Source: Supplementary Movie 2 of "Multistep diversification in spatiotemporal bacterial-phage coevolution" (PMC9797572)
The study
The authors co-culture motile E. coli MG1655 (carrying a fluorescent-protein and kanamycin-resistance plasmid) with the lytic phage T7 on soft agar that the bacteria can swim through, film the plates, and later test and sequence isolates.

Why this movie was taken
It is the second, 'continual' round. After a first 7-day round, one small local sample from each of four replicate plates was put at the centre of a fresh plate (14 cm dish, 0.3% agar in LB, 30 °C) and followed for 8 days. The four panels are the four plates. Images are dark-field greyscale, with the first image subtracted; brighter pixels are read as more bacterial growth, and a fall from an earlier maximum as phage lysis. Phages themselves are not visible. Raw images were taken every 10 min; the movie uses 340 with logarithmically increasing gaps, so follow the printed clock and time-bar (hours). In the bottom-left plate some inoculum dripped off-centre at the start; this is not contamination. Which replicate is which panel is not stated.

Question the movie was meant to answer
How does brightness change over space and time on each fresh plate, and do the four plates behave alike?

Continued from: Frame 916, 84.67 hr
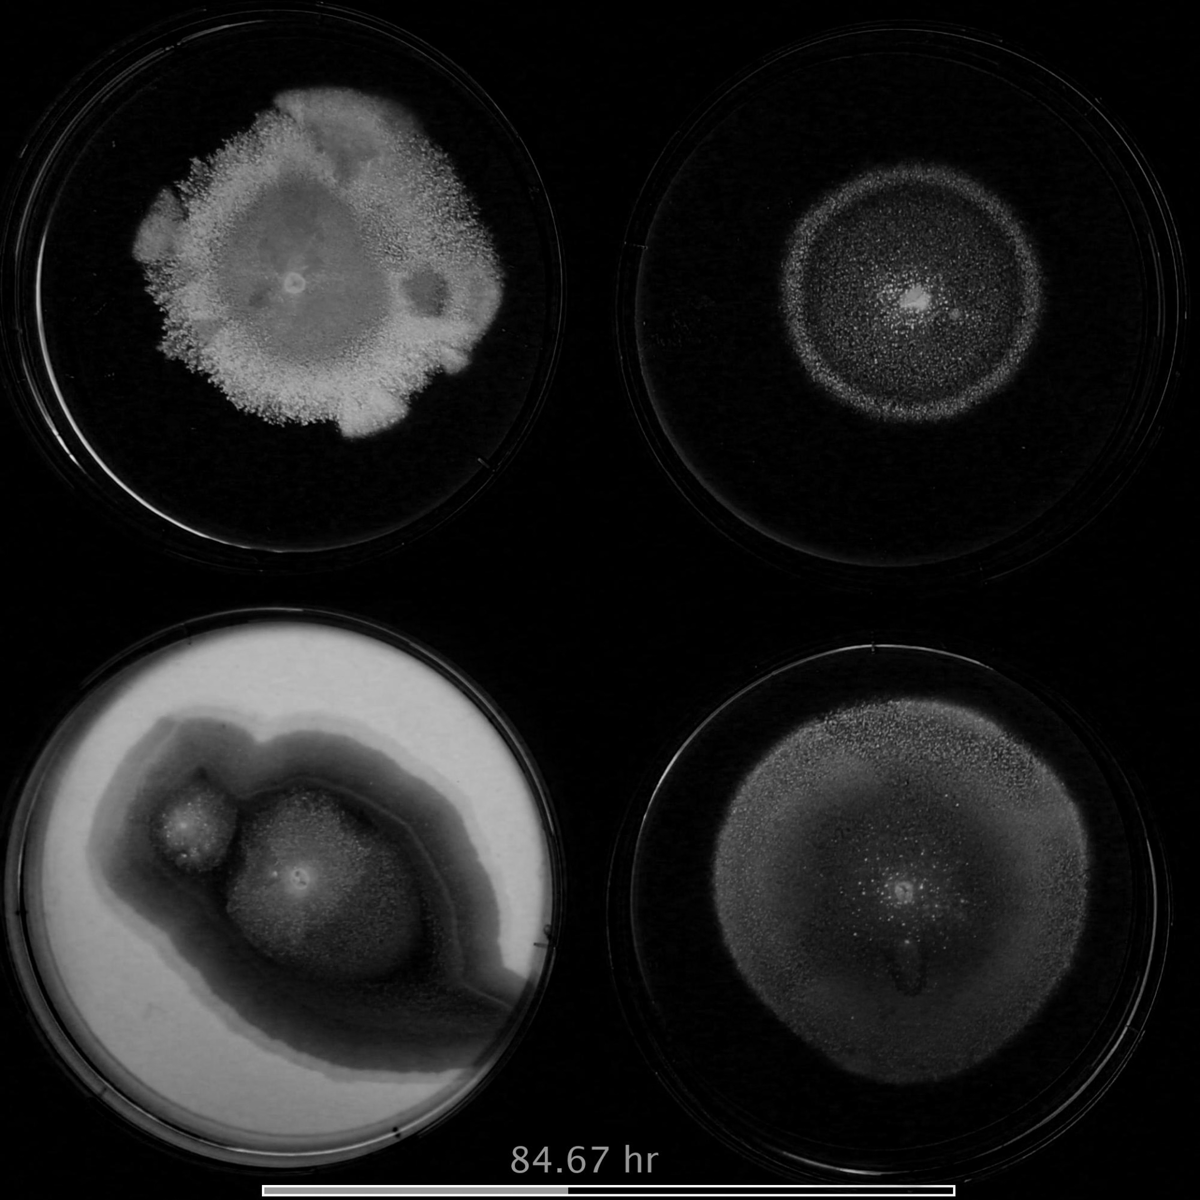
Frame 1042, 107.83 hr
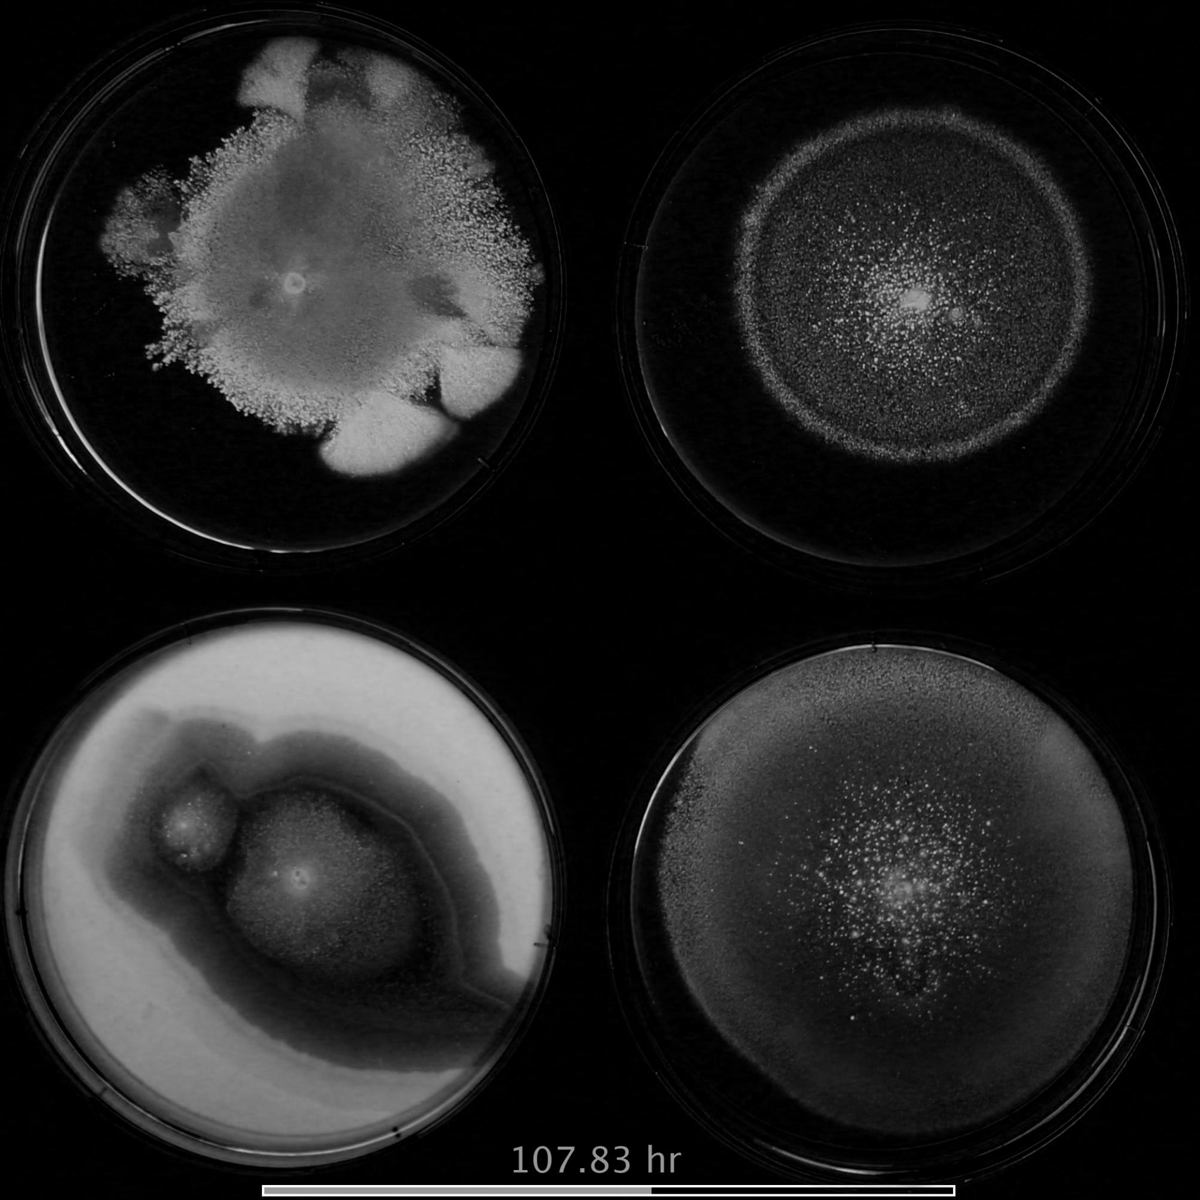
Phage probably now catch some of the fast lineages at upper left but not others. The left-flank fan and the middle of the broad top fan, which started smooth, hollow out, darken and break into puncta, so T7 has probably lysed most of their cells. From the shoulders of the top fan, however, two newer lobes push on, one dense enough to reach the wall as a bright fan; these may be faster or less sensitive variants. The two fans at the lower right flank also stay dense, widening at about 0.5–0.9 mm/h while much of the granular front advances 0.4 mm/h or less. The dense fans probably carry resistance with better motility, or have simply not met enough phage yet. A dark gap persists where the lower two approach, probably from nutrient depletion or phage between them. The central clearing slows to roughly 0.3 mm/h on most sides and reaches the right-hand pit.

On both right-hand plates, puncta brighten over a widening central zone behind fronts moving at 0.5–0.7 mm/h; the lower-right front reaches part of the wall. Their growth where the bulk is dim supports resistant clones, perhaps feeding on lysis products.

At lower left the sharp halo edge stays put, but the shallow dimming step keeps crossing the lawn at about 0.35 mm/h, so the lawn is not wholly protected.

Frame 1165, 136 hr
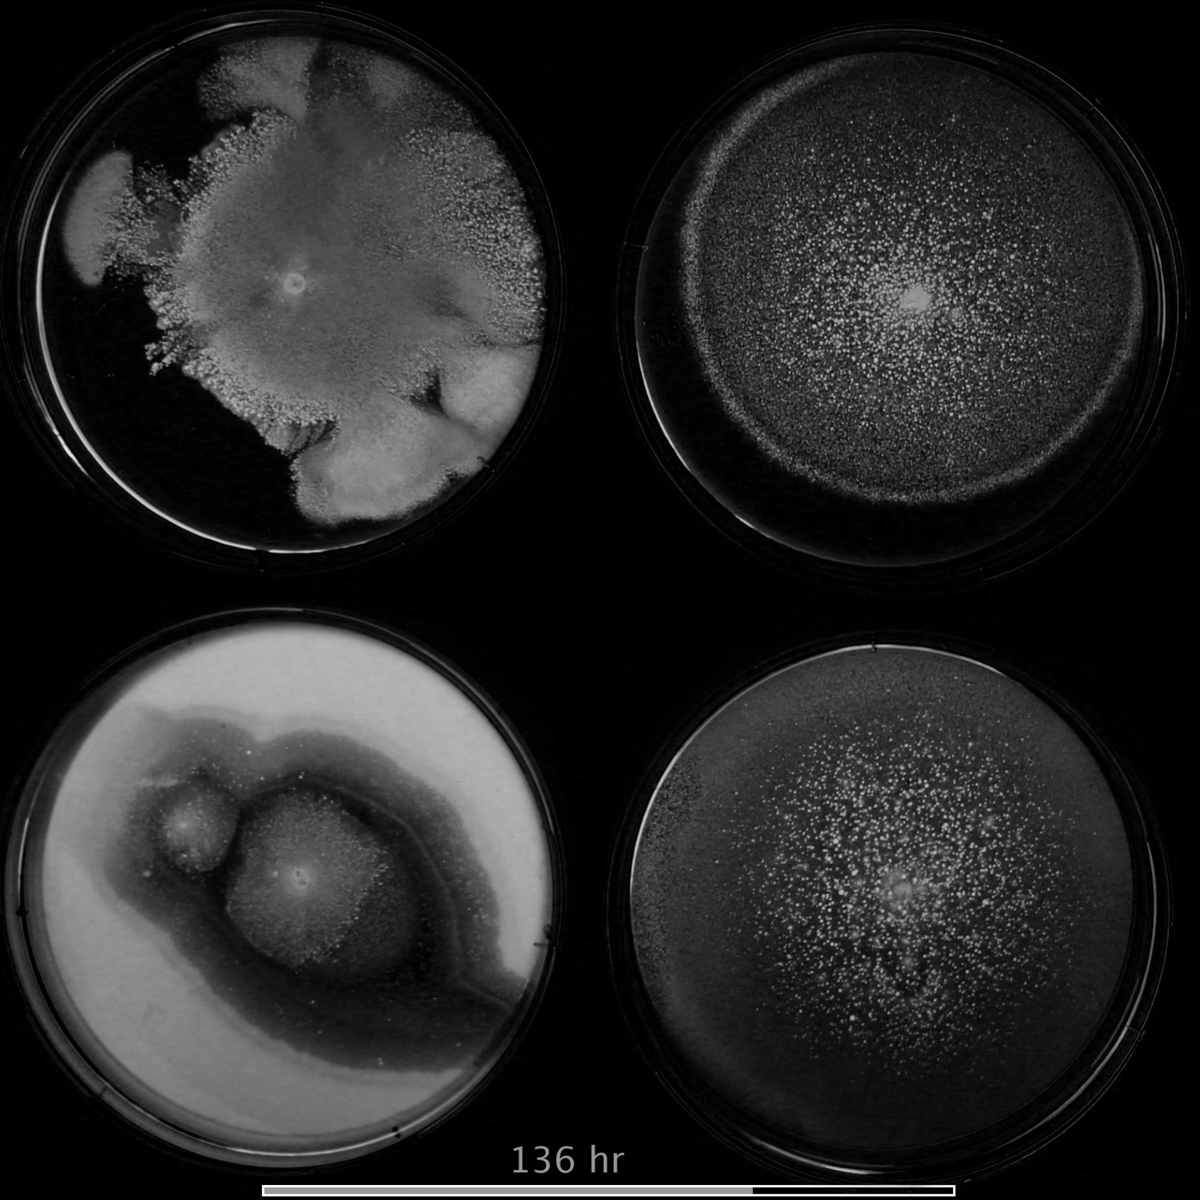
T7 now probably reaches the upper-left fans that had stayed dense. The larger one at the lower right flank advances at about 0.4 mm/h, then dims from about 125 h as its smooth edge turns ragged and granular. This favours "not yet met enough phage" over full resistance, though starvation could add to the dimming. Its neighbour reaches the wall and also dims, and the dense top fan turns granular along its left edge. On the left flank, a new smooth fan emerges through the punctate remains of an earlier one, probably a survivor or variant that swims better. The granular front beside it has almost stopped.

At right, puncta brighten progressively outward, at roughly 0.6 mm/h. Clones probably grow up in place, a delay after the front passes and the bulk thins. The upper-right front slows slightly to 0.4–0.5 mm/h; the lower-right population fills its plate and its outer growth dims.

At lower left, the shallow step reaches the wall by about 130 h. A granular boundary now divides the central colony: its older, inoculum side brightens by about 15% while the dim crescent beyond stays flat. This points to regrowth on one side, probably by resistant cells, rather than new lysis on the other. A few new puncta in the halo suggest further survivors.

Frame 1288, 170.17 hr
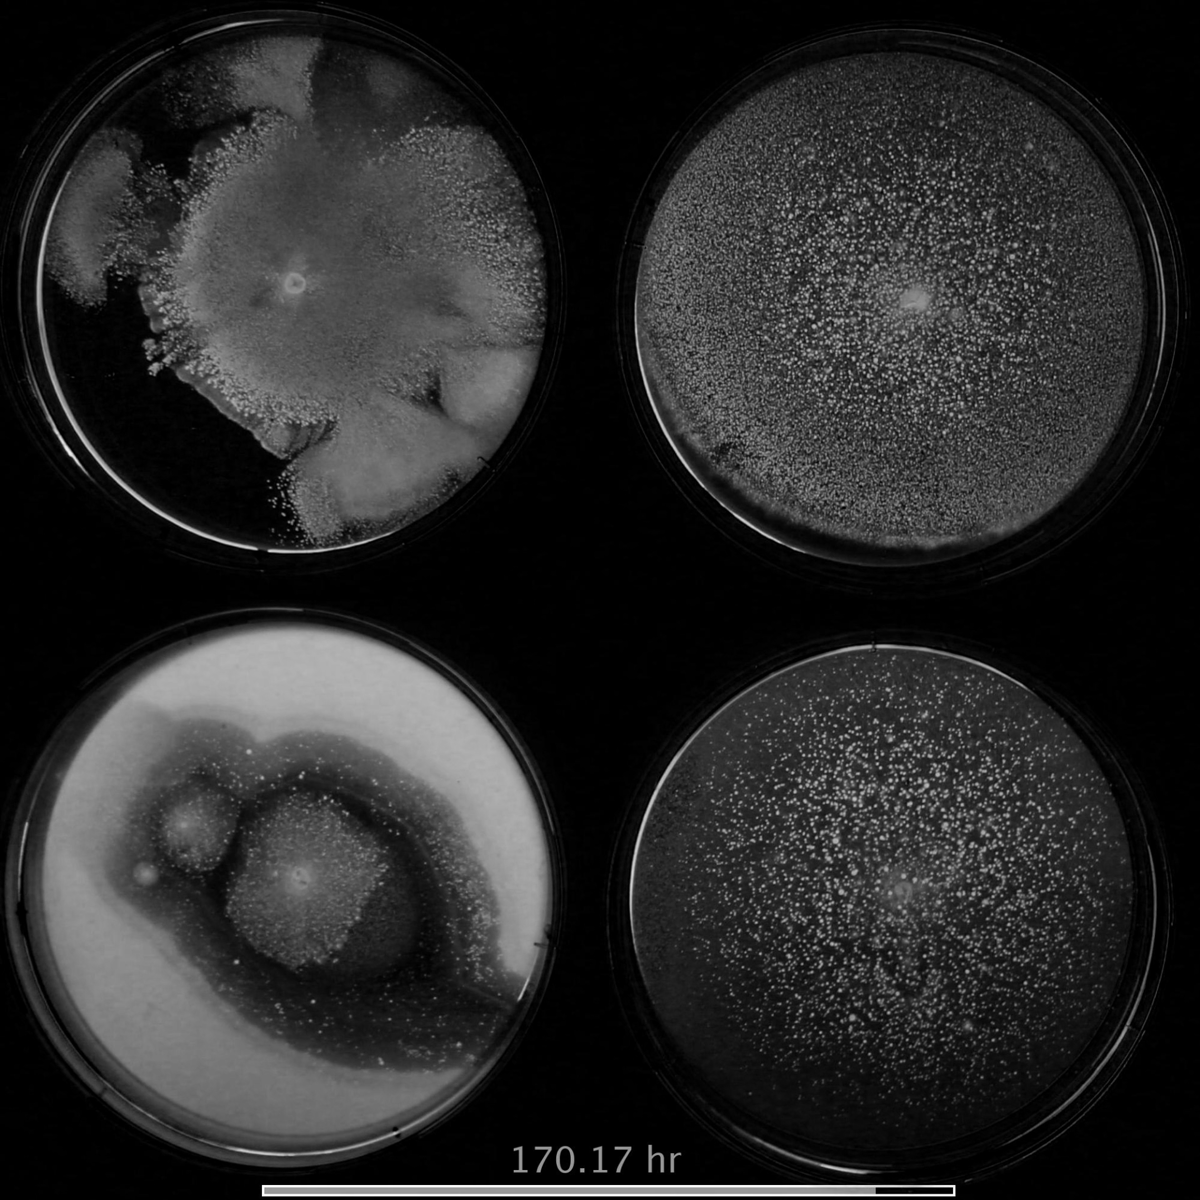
Resistant clones now probably dominate the visible regrowth. On the lower-left plate, whose cleared edge stays fixed, many puncta brighten within the halo, densest in the recently cleared outer band, and one grows into a small round colony beside the middle drip. Debris from lysed cells may feed them.

At lower right, the background has settled after its earlier dimming, and puncta emerge outward more slowly, at about 0.4 mm/h, toward the wall. At upper right, fine puncta brighten almost together across the outer plate between 136 and 156 h, and the front takes the last free medium at 0.3–0.5 mm/h; its bright rim disappears at the wall. The outer puncta are finer and more crowded than near the centre, perhaps because more clones share the nutrients. From about 156 h the outermost already start to dim, so not all of this regrowth lasts.

At upper left, phage probably still overtake the swimmers: the newest left fan reaches the wall but thins into grains, and the top and lower fans fragment along their left edges. The old granular front barely moves, leaving medium uncolonised.

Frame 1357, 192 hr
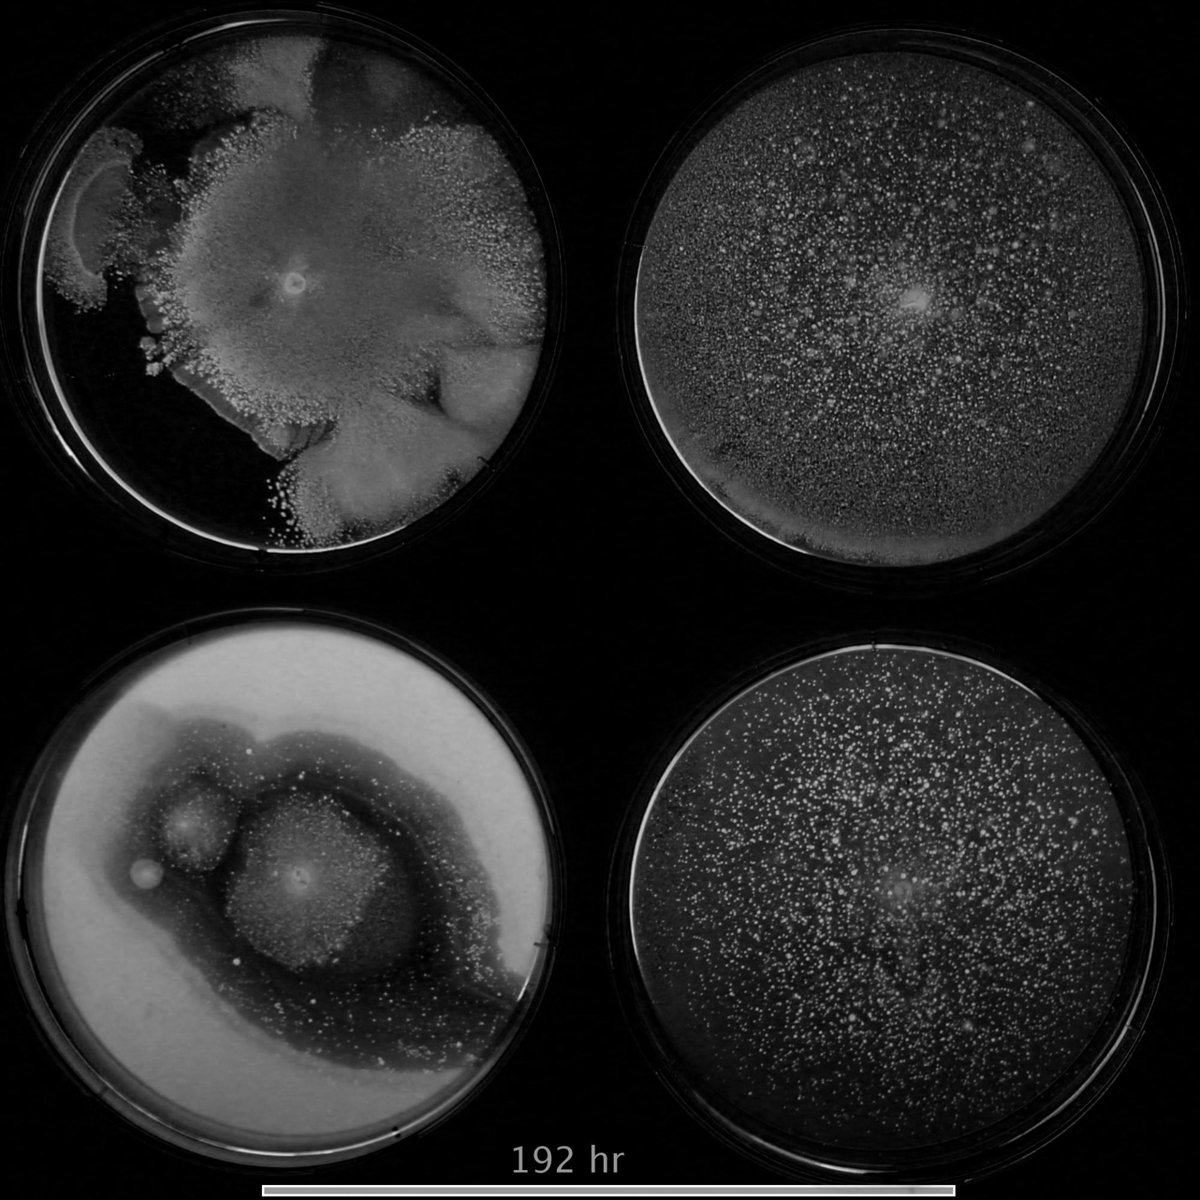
Regrowth does not secure the survivors: on the upper-right plate many puncta fade, both the crowded outer ones and bright ones near the centre, and about a quarter fewer stand out than at 170 h, while a scattered minority persist or widen into soft-edged spots. Many of these clones were thus probably only partly resistant, or are now starving, and an evolved phage is possible. Bacteria there also fill the last strip at the wall, at roughly 0.4 mm/h, as smooth growth not yet broken into grains.

At lower right, puncta emerge close to the wall over a steady, dim background, and most inner ones dim only slightly, so clones outlast the bulk across nearly the whole plate.

At upper left, the newest left fan hollows out. Its interior loses over a quarter of its brightness while the outer crescent keeps its own, leaving a sharp boundary, as expected if T7 lyses it from within; the boundary slows as it nears the wall. The old front leaves medium uncolonised.

At lower left, the cleared edge holds, but the small round colony widens from about 6 to 8 mm, probably a resistant lineage. By eight days, the plates have diverged markedly.

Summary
Motile E. coli grow and swim outward through soft agar while T7 probably infects and lyses cells that it can reach, so growth, lysis and survival follow one another across each plate. Until about 43 h the central populations, carried over from a week of co-culture, stay confined and speckled, mostly spreading at only 0.5–0.8 mm/h; the phage-free control spreads smoothly at about 5 mm/h and fills its plate in about 14 h. At lower left, the middle drip swims out and is largely erased by 22 h, while a susceptible-looking lineage from the wall drip breaks out at about 33 h, swims at 5–8 mm/h and fills most of the plate by 65 h. It is excluded around the slow colonies, where a halo eats into established growth and then halts by about 72 h; a shallower dimming step goes on to cross the lawn. By 85 h growth collapses behind the upper-left front and faster fans break out, many of which later thin or fragment. On the right-hand plates, slow fronts cross the dish while the bulk dims and puncta, probably resistant clones, brighten outward behind them. From about 156 h many upper-right puncta fade, while lower-right puncta come to span the plate. Phage were never seen directly, so lysis and starvation cannot be fully separated, although the control lawn did not dim up to 32 h.

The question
Brightness rises at an advancing front, then usually falls behind it, and often returns as scattered puncta. The four plates share slow, granular early spread (42.83 hr) but do not behave alike. Upper left forms a central clearing and fans (84.67, 136 hr) and leaves medium uncolonised (192 hr). Upper right spreads as a ring with puncta behind it. Lower right fills, dims and becomes punctate. Lower left keeps a dense lawn around a cleared halo, but its stray drips make it a poor comparison. The movie answers the descriptive question clearly, but only partly explains it: resistance, phage evolution and starvation remain inferences, and each plate had a different inoculum.

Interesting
1. The lower-left halo advances at roughly 1 mm/h through recent growth, then its sharp edge halts by about 72 h. From there a second, shallow step crosses the lawn at a steady 0.35 mm/h to the wall by about 130 h, removing roughly 3–25% of the brightness. T7 can infect stationary E. coli in other work, with slower lysis after long starvation (PMC7458820), and crosses lawns at about 0.2 mm/h (PMC4690605), so the step may be slow or partial lysis of starved cells (low to moderate confidence). A starvation wave is the rival. Plate samples taken either side of the step for phage and live cells, and run the control for eight days.

2. Upper-left fans outrun the granular front, then several darken from behind or within (84.67–192 hr), and newer lobes grow from the shoulders or remains of earlier ones. Faster swimming may come with phage sensitivity, for example by reverting a costly resistance mutation (low to moderate confidence). In another E. coli phage system, mucoid resistant mutants swam less well (PMC11541549). Sequence fan and granular isolates, and measure their swimming and T7 adsorption.

3. Right-hand puncta brighten outward at about 0.6 mm/h until 136 h, roughly the front's speed. Later the lower-right ones slow to about 0.4 mm/h, while at upper right the outer ones appear almost together and start to fade from about 156 h. Clones may grow after a delay on nutrients freed by lysis, then starve or meet evolved phage (low confidence). Challenge time-stamped isolates with early and late phage, and test their growth on lysate.

